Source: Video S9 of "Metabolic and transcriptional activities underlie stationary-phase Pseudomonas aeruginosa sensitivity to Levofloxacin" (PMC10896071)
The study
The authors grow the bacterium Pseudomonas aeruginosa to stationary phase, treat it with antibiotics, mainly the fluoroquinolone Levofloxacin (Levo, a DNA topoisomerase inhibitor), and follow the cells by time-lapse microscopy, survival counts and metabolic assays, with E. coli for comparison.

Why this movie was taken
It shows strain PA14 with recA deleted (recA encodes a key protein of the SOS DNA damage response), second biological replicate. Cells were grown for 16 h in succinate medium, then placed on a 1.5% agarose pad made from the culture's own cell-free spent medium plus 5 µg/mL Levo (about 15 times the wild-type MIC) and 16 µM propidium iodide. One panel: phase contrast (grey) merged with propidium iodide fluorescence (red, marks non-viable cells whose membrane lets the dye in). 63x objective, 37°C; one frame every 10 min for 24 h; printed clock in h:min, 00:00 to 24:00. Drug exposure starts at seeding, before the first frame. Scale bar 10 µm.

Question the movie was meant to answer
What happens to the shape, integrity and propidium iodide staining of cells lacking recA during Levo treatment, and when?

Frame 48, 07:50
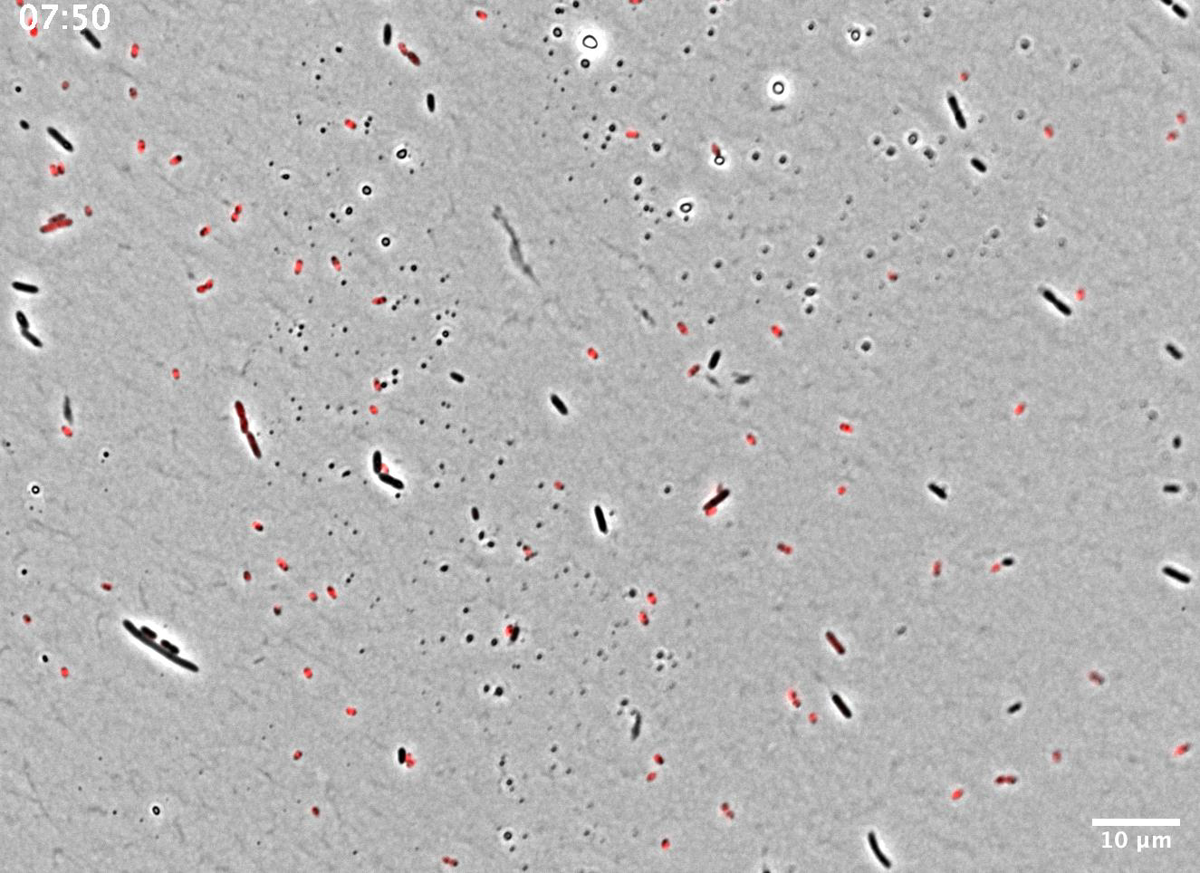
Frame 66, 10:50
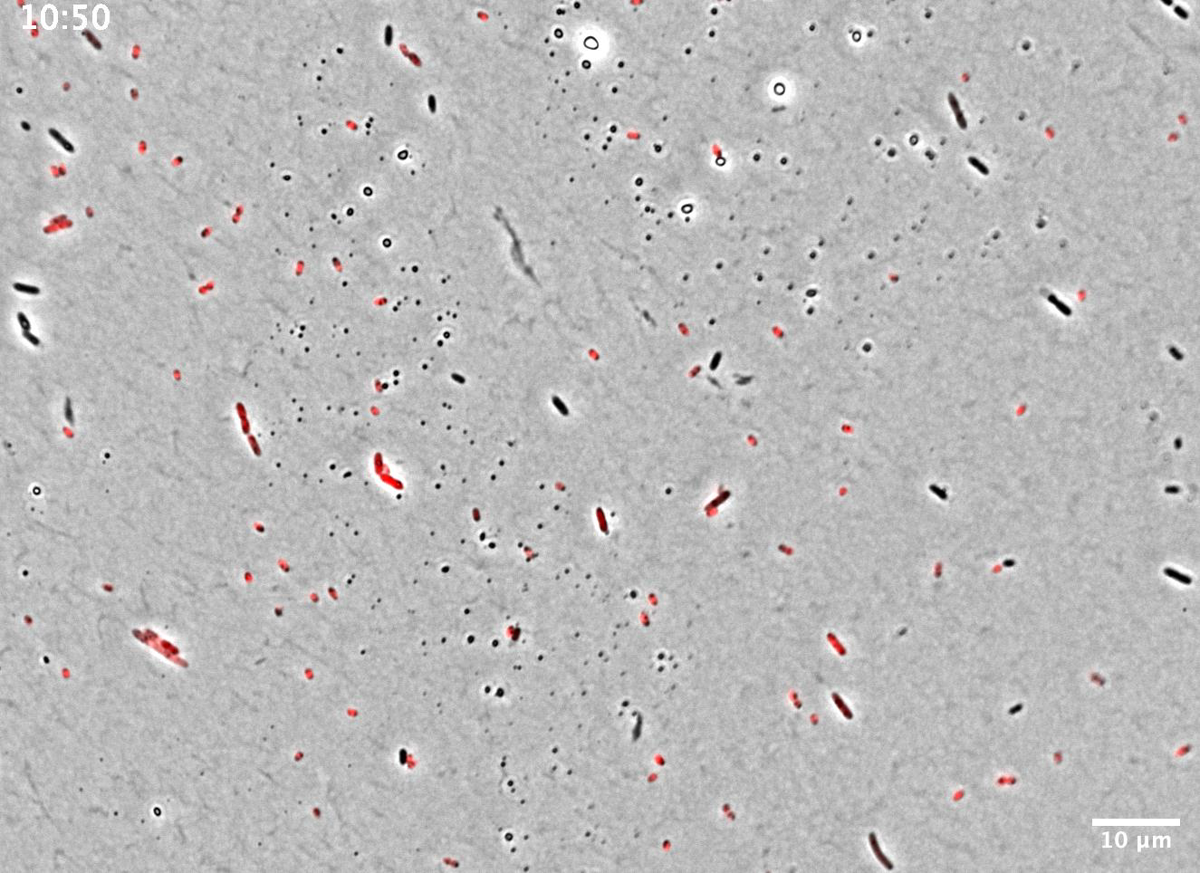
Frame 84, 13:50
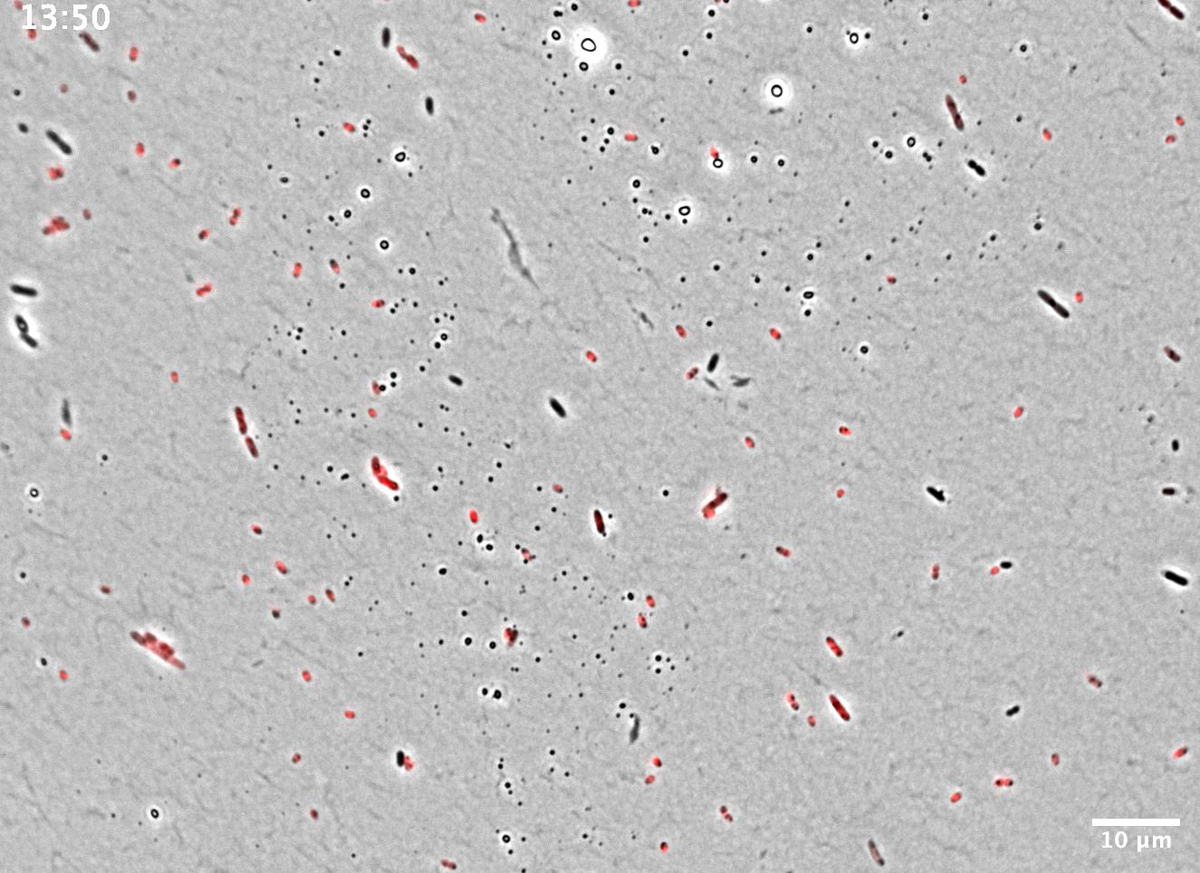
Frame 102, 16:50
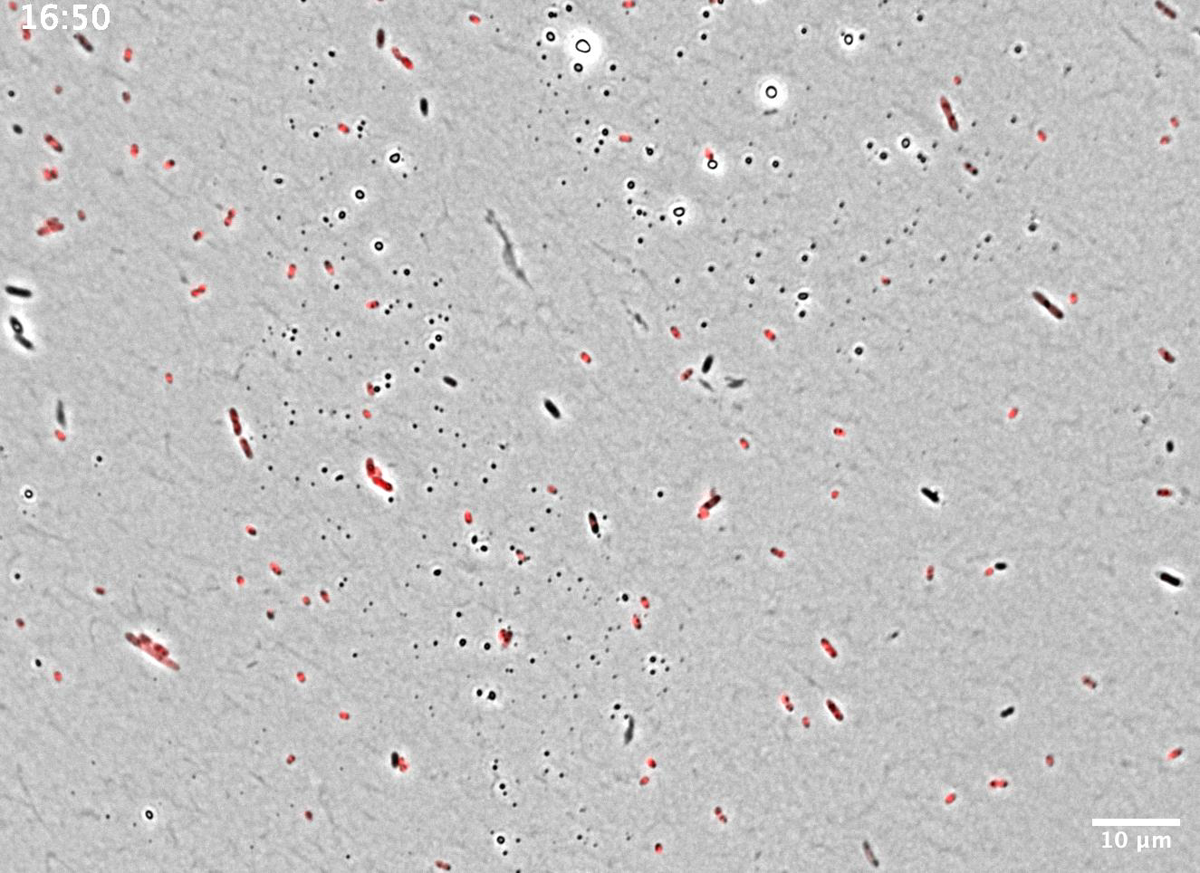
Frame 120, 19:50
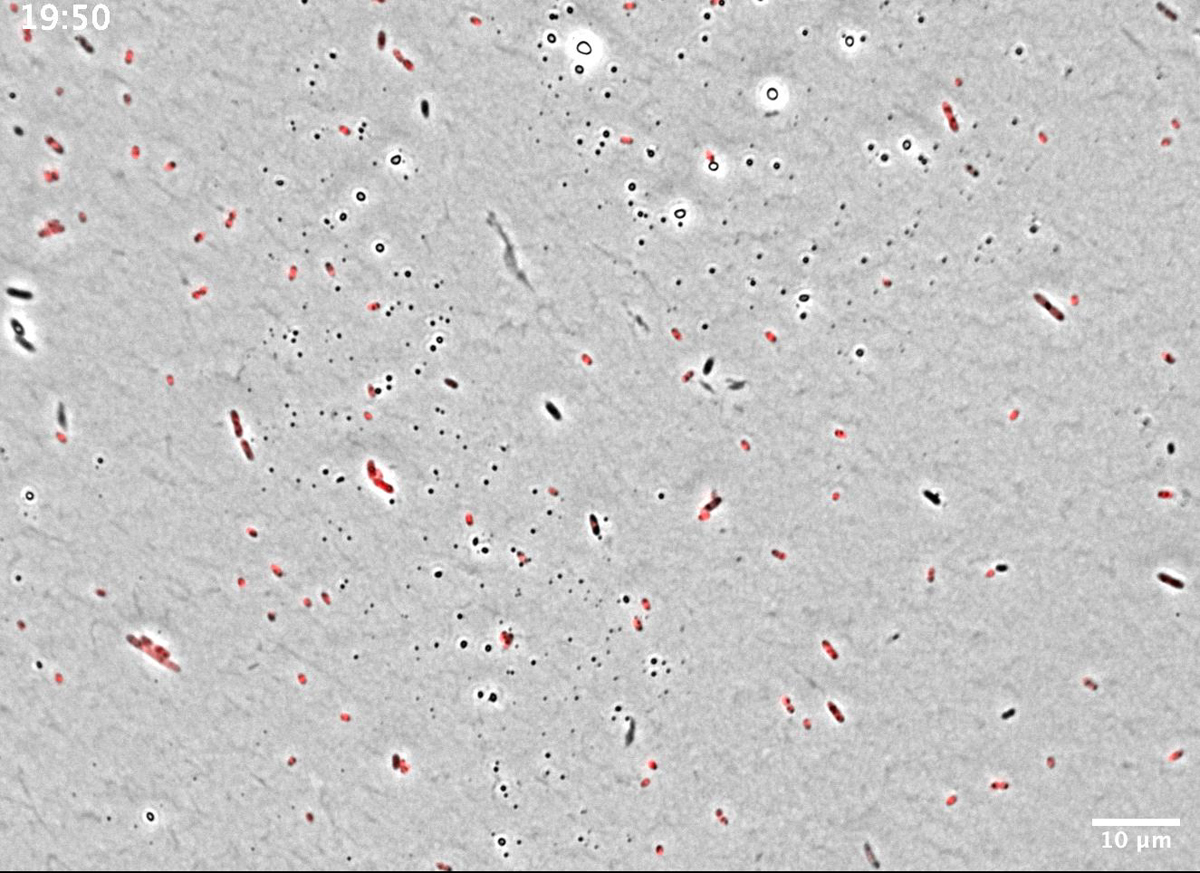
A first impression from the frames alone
A permeable rod loses most of its propidium iodide signal while staying phase-dense. Notes: the rod stains abruptly at about 09:10, loses over a third of its signal by 13:50, and keeps only a small central spot by about 17:00 with unchanged phase density. Long-dead cells in the same field fade far less, so bleaching alone is unlikely. Known: without RecA, RecBCD extensively degrades broken DNA in E. coli. Inference: nucleic acid is being degraded in a dead but not emptied cell, with the residual spot perhaps a resistant DNA remnant; RNA loss, or resealing with dye efflux, are alternatives. It warns that a late propidium iodide snapshot could score a dead cell as intact.

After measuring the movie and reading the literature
A dead bacterium slowly loses its death stain
One antibiotic-treated bacterium turned red with a dead-cell dye at about 9 hours and then lost about four fifths of that red in 6 hours, down to a small mid-cell spot; strong fading in dead rods that stay mostly dark was counted in 11 of 60 rods across five movies, including normal cells that still have recA, but the single mid-cell spot was seen in this one rod only.

First, what cannot be decided: no movie here carries an independent DNA or RNA label, fresh dye was not re-added, and there is no recA recB strain. The cause of the fading is therefore untested.

The fading itself is real, in one rod. A recA-null rod just below the centre excludes propidium iodide until 09:00, is red at 09:10, brightens for two hours, then loses 42% of its peak by 13:50 and 81% by 17:00. A small mid-cell spot then persists to 24:00. Bleaching is unlikely: it fades at 0.32 per hour while non-collapsing neighbours that had already peaked lose 0.01-0.04, and the remaining spot is nearly stable. Phase focus shows no sustained change, though fluorescence focus cannot be checked separately.

The reader's 'unchanged phase density' is only partly right. The rod loses about a quarter of its dark area after its red peak and pales exactly where the residual red lies; its poles stay almost black. Display clipping, in phase and probably in red, limits both measurements.

How common is it? Among isolated rods that started dark and stained mid-movie, loss of more than 60% with at least half the dark area kept occurs in 2 of 12 here, 3 of 9 in the other PA14 recA replicate, 3 of 11 and 3 of 25 in two wild-type PA14 movies, and 0 of 3 in PAO1 recA. One wild-type case is a touching pair. Strong fading is thus not confined to recA mutants, and degradation caused by lack of RecA is not needed to explain it, although these counts cannot exclude a contribution. Only 2 of 60 lose more than 80% while keeping half their area, and one of those is wild type.

What stays peculiar to this rod is the pattern. The central share of red rises from 0.56 to 0.94; no other listed rod ends above 0.62, and most show no inward shift. That is one cell, so I claim nothing general about it.

The most likely reading is post-mortem loss of dye-binding nucleic acid from a leaky, contracting cell. Resealing, or dye exclusion from condensed poles, remains possible.

The paper does not describe this in the text, captions and figures examined; it samples nothing between 7 and 24 h. Supplement images could not be opened. A 2016 single-cell study already reported dye loss beyond bleaching in antibiotic-treated dead bacteria, with reduced DAPI. This is a modest new example of a known kind.

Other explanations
1) Unrestrained RecBCD DNA degradation because recA is absent: about 10% as the specific cause. For: established in recA E. coli (knowledge). Against: 6 of 36 wild-type PA14 rods meet the same criterion versus 5 of 21 recA rods. These counts are small and cannot exclude a contribution.
2) Membrane resealing with dye exclusion or efflux: about 10%. For: poles end at display zero and stay dark. Against: a spot persists, the cell shrinks and its centre pales. Not excluded.
3) PI displacement or exclusion by condensed cytoplasm in the dark poles: about 7%. For: the spot lies where the cell is palest. Not testable here.
4) Focus, drift or display artefact as main cause: about 5%. No sustained phase-focus change, but fluorescence focus cannot be measured separately and a display floor can deepen the loss.
5) Photobleaching: about 3%. Same exposure for all; this rod falls only 0.03/h after frame 103.

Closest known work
Nearest opened: PMC5007472 (passages read), time-lapse PI in C. glutamicum and other microbes. Antibiotic-treated PI+ cells showed PI decreases faster than bleaching (1-3%), ghost cells lost PI quickly through DNA loss, and reduced PI correlated with reduced end-point DAPI. Same: the phenomenon and a tested link to DNA. Left as new: P. aeruginosa with levofloxacin, occurrence with and without recA, and one rod that ends with a mid-cell spot between dark poles.
PMC4337318 (passages read): PI/SYTO9 pitfalls in P. aeruginosa; no single-cell PI loss in those passages.
PMC12462666 (search abstract only): RecN/RecA-ordered DNA supercompaction after ciprofloxacin in E. coli.
PMC10051365 (search abstract only): chromosome segregation and division defects in E. coli recombination mutants.

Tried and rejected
Fixed-mask tracking gave spurious late drops from drift; replaced by per-frame segmentation. Early-stained pale cells are poor bleaching controls because merged red partly clips over pale phase. My first report described inward retreat as a general pattern; the count of central share contradicts that, so it is withdrawn. It also called PAO1 recA weakly positive; with the size and isolation criteria it is 0 of 3. Wild-type rods 679,336 and 397,240 lose >90% but keep only 16-29% of dark area, so they are not matches; the second main-movie rod (976,165) loses 97% but keeps 17%. Wild-type 560,172 passes the isolation filter but is a touching pair in the images; without it the wild-type count is 5 of 36. The scoring warning is weak for this rod, which keeps a visible focus at 24 h. Checks ended in a printing error after the counts; 38 reran other3 and other6, and only the top 12 rows of a check are listed.

